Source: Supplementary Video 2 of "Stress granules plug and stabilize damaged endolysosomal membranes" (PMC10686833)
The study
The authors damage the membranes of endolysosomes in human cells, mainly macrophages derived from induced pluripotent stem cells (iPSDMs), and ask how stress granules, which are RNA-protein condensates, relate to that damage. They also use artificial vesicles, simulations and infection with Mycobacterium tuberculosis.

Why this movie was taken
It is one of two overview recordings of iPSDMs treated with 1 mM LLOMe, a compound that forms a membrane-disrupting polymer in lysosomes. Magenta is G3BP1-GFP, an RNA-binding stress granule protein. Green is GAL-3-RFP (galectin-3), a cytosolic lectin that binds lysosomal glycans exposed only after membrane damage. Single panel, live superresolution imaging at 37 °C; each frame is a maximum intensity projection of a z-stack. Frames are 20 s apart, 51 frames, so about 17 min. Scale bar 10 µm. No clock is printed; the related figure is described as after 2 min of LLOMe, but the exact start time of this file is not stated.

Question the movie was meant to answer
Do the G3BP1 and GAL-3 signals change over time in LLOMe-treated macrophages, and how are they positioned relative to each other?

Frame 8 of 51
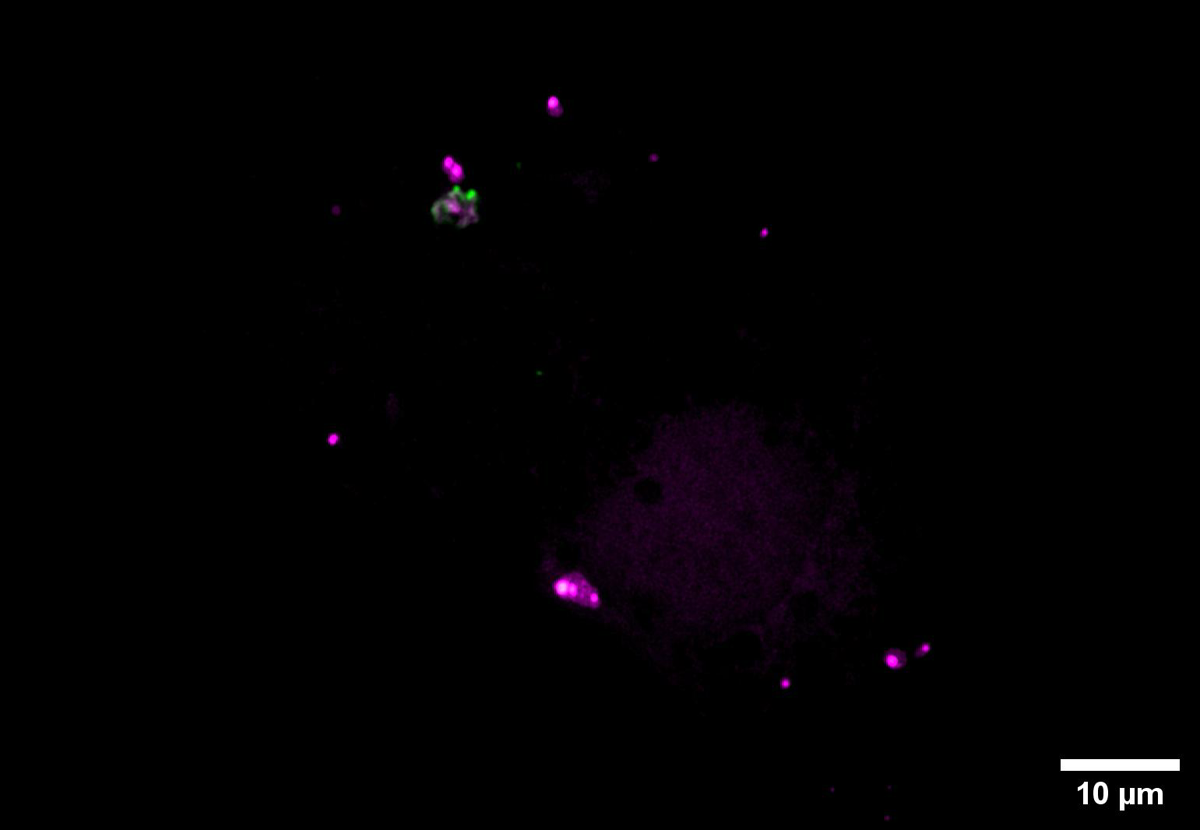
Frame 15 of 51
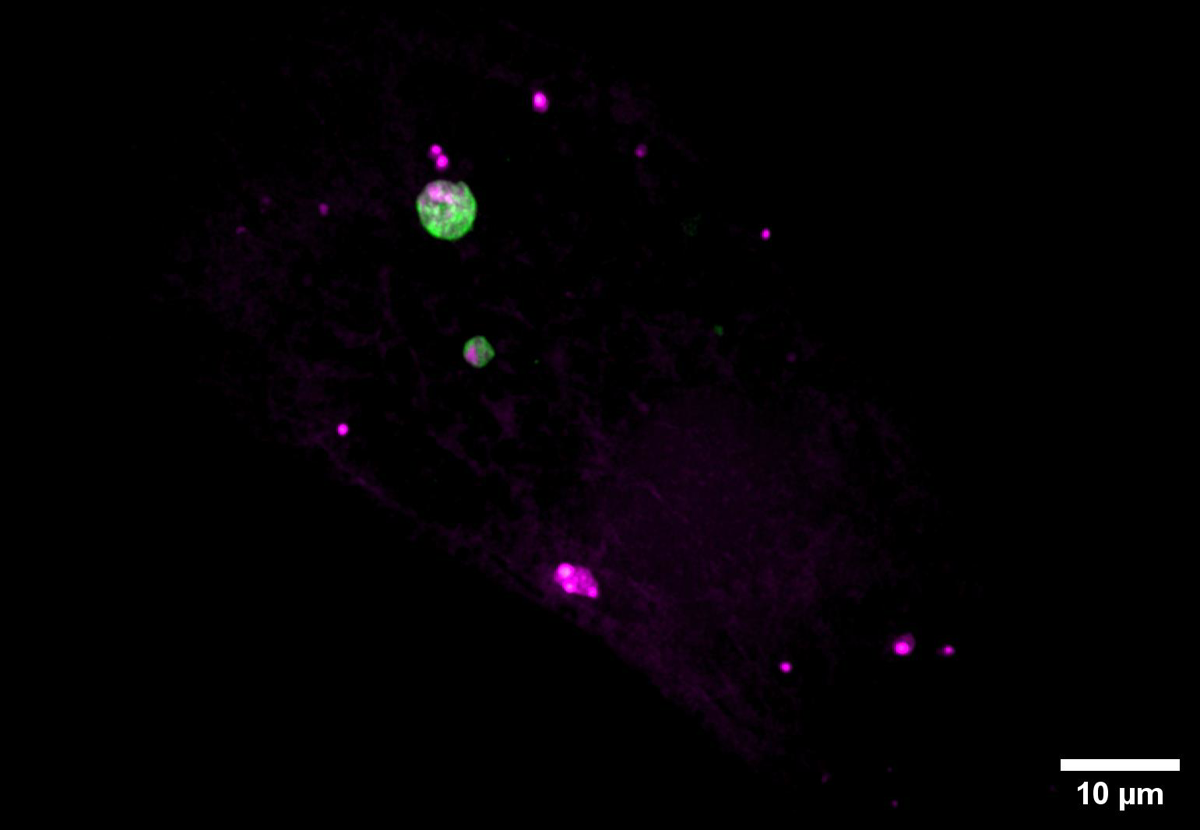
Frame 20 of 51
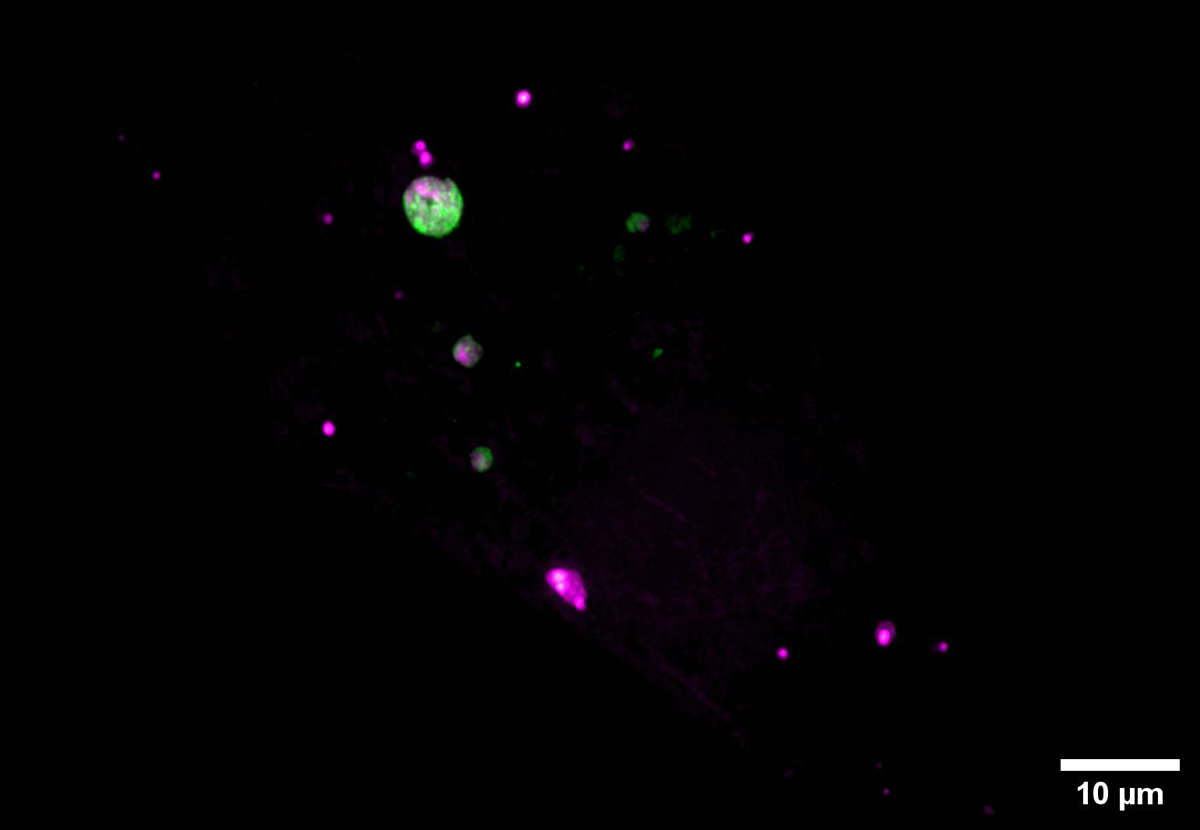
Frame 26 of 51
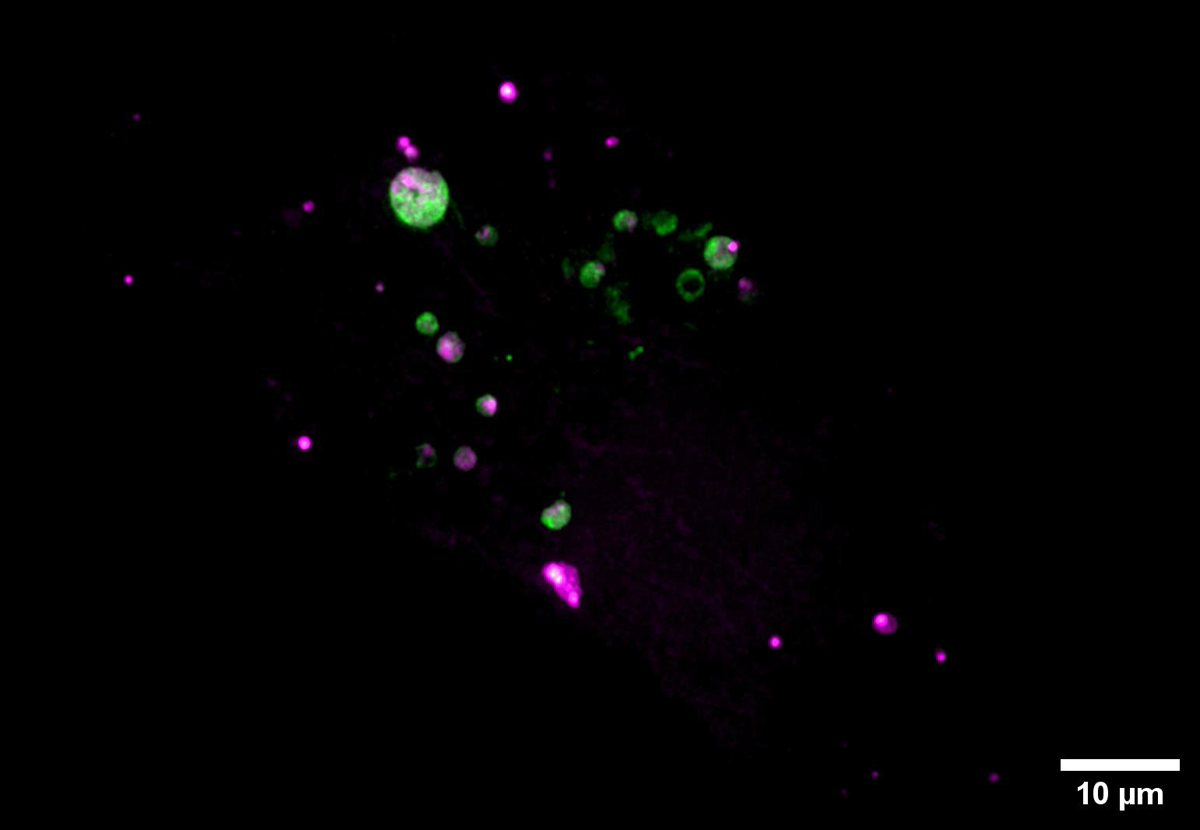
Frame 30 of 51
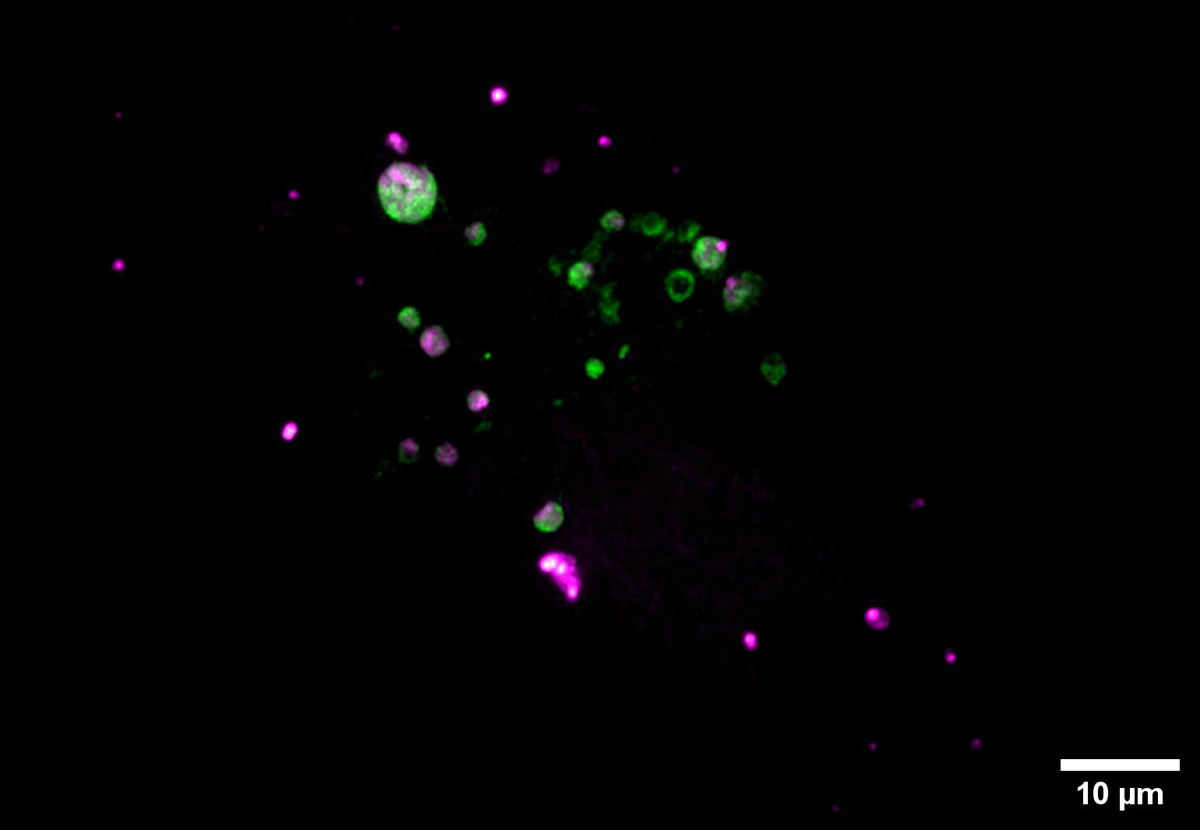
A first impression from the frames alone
Several ruptures occur right beside G3BP1 bodies that were already there. Seen: the first large rupture appears next to the older doublet, and its first GAL-3 puncta lie on the face toward it (frame 8). The organelle beside the largest body turns GAL-3-positive at frame 21. At frame 22 GAL-3 appears against a G3BP1 dot already present in frames 20-21, and the two then move together to the end. Inference: an existing condensate or G3BP1-filled vesicle could be docked on a fragile organelle, mark a small earlier lesion, or seed the new condensate. The notes mention each case but do not ask whether the recurrence exceeds chance. Many bodies in the cell never pair with a rupture, so chance is a serious alternative.

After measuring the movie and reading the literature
Lysosome ruptures beside older granules: chance not excluded
In one drug-treated macrophage, two of three claimed lysosome ruptures began next to RNA-protein granules already visible for minutes, but the third began about 4 µm away, and across 28 ruptures the closeness was not clearly more than chance.

First, what could not be tested. Only projections are supplied, so depth is unknown, and lysosomes were not labelled before LLOMe, so docking before rupture cannot be seen. The chance test was run and did not clearly support the claim.

When LLOMe tears a lysosome open, galectin-3 floods it and G3BP1 condenses there. The finding says several tears occur beside G3BP1 bodies already present. Two of its three cases hold, all in one cell. The dot near the galectin ring is the strong case: it can be tracked back to frame 4, at least 5.7 minutes before galectin-3 appears beside it at frame 21, and then stays on the rim. The first large rupture does open on the side facing the doublet, at frame 7, but the doublet stays about 2 µm outside the rim and later moves off. The organelle near the largest body lit up 4.3 µm from the nearest G3BP1 edge.

Across 28 galectin-3 onsets, four lay within 1 µm of an existing body, against two expected in random cytoplasm (p=0.155); median distance was 5.97 against 6.21 µm. One of those four bodies was fresh, first seen at frame 23, and two were not inspected. Against a pure-chance reading, a null limited to the galectin territory gave p=0.003, and two of four threshold settings in the second cell, Video 1, gave p of 0.02 or less; the other two gave nothing. The method is not blind: it sees G3BP1 rise after onset.

My reading, an inference at about 60%, is coincidence in a crowded projection plus one real attachment. An early leak below galectin detection is the main rival: the paper reports G3BP1 before galectin-3, and the frame-23 dot leads by 40-60 s. Seeding is weak: G3BP1 polarity points to the old body in one of three cases. The dot's jitter fell at rupture, which fits capture then as well as earlier docking. No cause was tested.

The authors already display the events: Video 3 arrowheads the dot and Video 4 crops the doublet, and the review file mentions condensates with galectin-negative lysosomes. Tethering of RNA granules to lysosomes is known (PMC11928461). Extended Data Fig. 1 and Videos 6-7 remained unopened. What is left as new is narrow: one body in this cell long predated the galectin signal beside it. Whether older granules predict rupture needs z-stacks of many labelled cells.

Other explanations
(a) Early lesion marker (about 20%): the body sits on a leak below GAL-3 detection. FOR: the paper reports G3BP1 before GAL-3 at about 1 s sampling (Fig. 1h,i), and a fresh dot at frame 23 here precedes GAL-3 at frames 25-26 by 40-60 s, n=1. AGAINST: 5.7 min for case 2 is far longer. No leak marker, so untested.
(b) Docked granule that seeds the plug or weakens the membrane (about 10%). FOR: in case 1 G3BP1 polarity points to the doublet, within 15-24° in frames 10-16 and 12° in frames 17-51. AGAINST: it starts at 142° and 69° in frames 8-9; case 2 is loose (11-46°); case 3 points away (112-179°). So 1 of 3 aligned. The case 1 patch starts apart from the doublet. Cause untested.
(c) Depth overlap in projection explains every case (about 10%). FOR: no z data. AGAINST for case 2: it stays on the rim while the cell drifts about 8 µm.
Artefacts: saturated G3BP1-dominated pixels were masked, drift was corrected by median body motion, and changing display range was handled by local contrast in Video 1.

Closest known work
Nearest: PMC10686833 (source, opened): same movie, proximity above chance and G3BP1 before GAL-3. Left as new: only the note that one body in this cell was at least 5.7 min older than the GAL-3 signal beside it, with no demonstrated excess over chance.
PMC11928461 (opened at passages): ANXA11 condensates tether RNP granules to lysosomes, order lipids and stiffen the assembly. Same: granule docked on a lysosome. Differs: no passage on lysosomal rupture was returned.
PMC11649789 (opened at passages): calcium from damaged lysosomes triggers stress granules; states the group saw granules at a distance from damaged lysosomes. Differs: damage comes first.
PMC6890474 (abstract only): RNA granules hitchhike on lysosomes through ANXA11.
PMC8586448 (abstract only): G3BP1/2 and TSC complex at lysosomes.
Five searches returned no paper on rupture favouring sites with older granules; the searches see titles and abstracts of open papers only.

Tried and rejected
GAL-3-territory null (4 vs 0.83, p=0.003): reported, but given less weight because its random points lie far from bodies (median 10.0 µm against 6.2 in cytoplasm), which I infer reflects G3BP1 bodies lying mainly at the periphery. First Video 1 tests: low p values against later sites, smaller difference against cytoplasm, and not stable when thresholds changed; some of the eight gallery hits look like dim smears or bodies already GAL-3-positive. Positive control: Video 1 G3BP1 contrast at event sites rises from about 0.5 to 0.66 at onset and 0.89 later, later sites 0.47-0.48. Polarity as a seeding test: 1 of 3 aligned. Finding intact organelles as dark voids: a void is visible near the largest body, none for cases 1 and 2.

